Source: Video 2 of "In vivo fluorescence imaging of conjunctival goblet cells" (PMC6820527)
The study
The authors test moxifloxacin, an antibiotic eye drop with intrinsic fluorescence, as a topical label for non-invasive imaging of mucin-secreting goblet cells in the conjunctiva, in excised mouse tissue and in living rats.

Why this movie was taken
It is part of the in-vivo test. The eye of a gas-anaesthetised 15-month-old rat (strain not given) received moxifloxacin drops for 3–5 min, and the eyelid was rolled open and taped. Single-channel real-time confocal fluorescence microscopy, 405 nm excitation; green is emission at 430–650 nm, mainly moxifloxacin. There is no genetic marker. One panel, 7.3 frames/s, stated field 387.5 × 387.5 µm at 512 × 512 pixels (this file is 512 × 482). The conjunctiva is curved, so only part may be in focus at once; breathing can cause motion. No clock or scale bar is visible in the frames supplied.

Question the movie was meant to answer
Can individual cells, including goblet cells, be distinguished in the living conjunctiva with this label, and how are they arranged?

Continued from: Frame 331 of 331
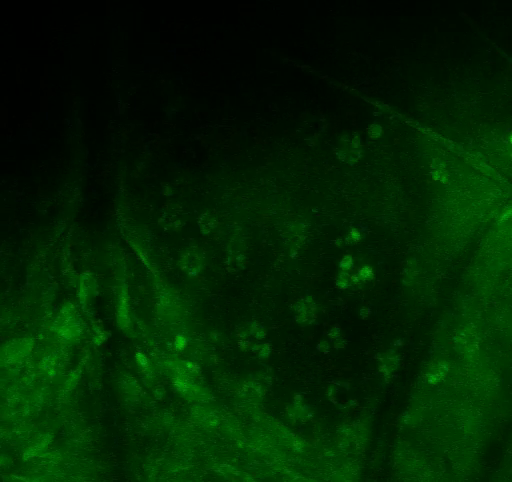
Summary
The conjunctiva appears as a folded mucosa in which flat surface cells cover groups of rounder, moxifloxacin-retaining cells. Goblet cells elsewhere store mucin in apical granules and release it onto the eye; here their identity is inferred.

At 0–0.5 s the surface cells dominate. By 0.7 s a focus shift reveals dozens of rosettes, which hold still until about 6.5 s. From then on the surface layer returns six times, beginning about every 7.4 s (near 6.5, 13.9, 21.4, 28.8, 36.3 and 43.7 s), for about 1.5 s each time, and the clusters come back unchanged. So regular a rhythm suggests a movement of the animal, perhaps deep, spaced breaths, rather than refocusing by hand. Between these visits the tissue slides sideways, probably through scanning. From about 17 to 27 s the scan crosses a straight dark strip, a probable fold or a vessel beneath the epithelium, and clusters continue beyond it. From 27 to 45 s, clusters in a dim area fade and sharpen in an order that suits a low dome, cut deepest in its middle, and the scan returns to clusters seen earlier.

Clusters kept their arrangement and label over the periods in which they could be followed, so no mucin discharge was visible. Changes in brightness mostly followed focus, which limits any reading of drug uptake or loss.

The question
The movie answers this partly. Individual cells can be distinguished in living conjunctiva: flat surface cells (frames 1 and 104) and rounded cells of about 8–10 µm separated by drug-poor seams (frames 247, 281, 321 and 331). The rounded cells lie in clusters, mostly 20–30 µm wide, many around a drug-poor centre, with some elongated groups and small groups of three. Clusters are spaced across the mucosa on both sides of the strip (frames 6, 200 and 281), beneath the surface cells (frames 101 and 104). Their shape and grouping fit goblet cells, and in mice goblet counts made with this drug label followed mucin-stained histology (PMC10755591). Without a mucin marker here, the movie cannot exclude other cells lining crypts. The region, bulbar or forniceal, also stays uncertain.

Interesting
1. Some clusters may share an outlet. Drug-poor gaps just beneath the surface match cluster centres far better than chance (frames 101 and 103), and a few holes persist at the surface itself (frames 217 and 325), so goblet cells might discharge into a common crypt. Openings of goblet-cell clusters are described in mouse conjunctiva (PMC5454891). I am moderately confident for the persistent holes only: surface cells cover the largest gap (frame 104), one hole was offset, and drug-excluding mucin could mimic a pore. A z-stack with MUC5AC and membrane staining would test this.

2. Cluster size varies. A three-cell group gained no members at different depths (frames 267–331), and a solid body of about 13 µm shows no subdivision (frames 247 and 281). These could be young or depleted clusters, or, for the solid body, a leukocyte. The size difference is fairly secure; its meaning is a guess. MUC5AC and CD45 staining, with lineage tracing in mice, would help.

3. Cluster cells stand out against dim surroundings (frames 200 and 281), perhaps because acidic mucin granules trap the drug. My confidence is low, since surrounding cells may be out of focus. Neutralising granules with bafilomycin, or emptying them with carbachol, should reduce the label if this is right.

4. The depth rhythm is very regular, and a similar one, about every 7 s, appears in the paper's other rat movie. It is far slower than ordinary rat breathing under isoflurane, where one recorded cycle took about 0.9 s (PMC11979124), so its source is a guess: sparse deep breaths, or the instrument. Recording respiration alongside would settle it.

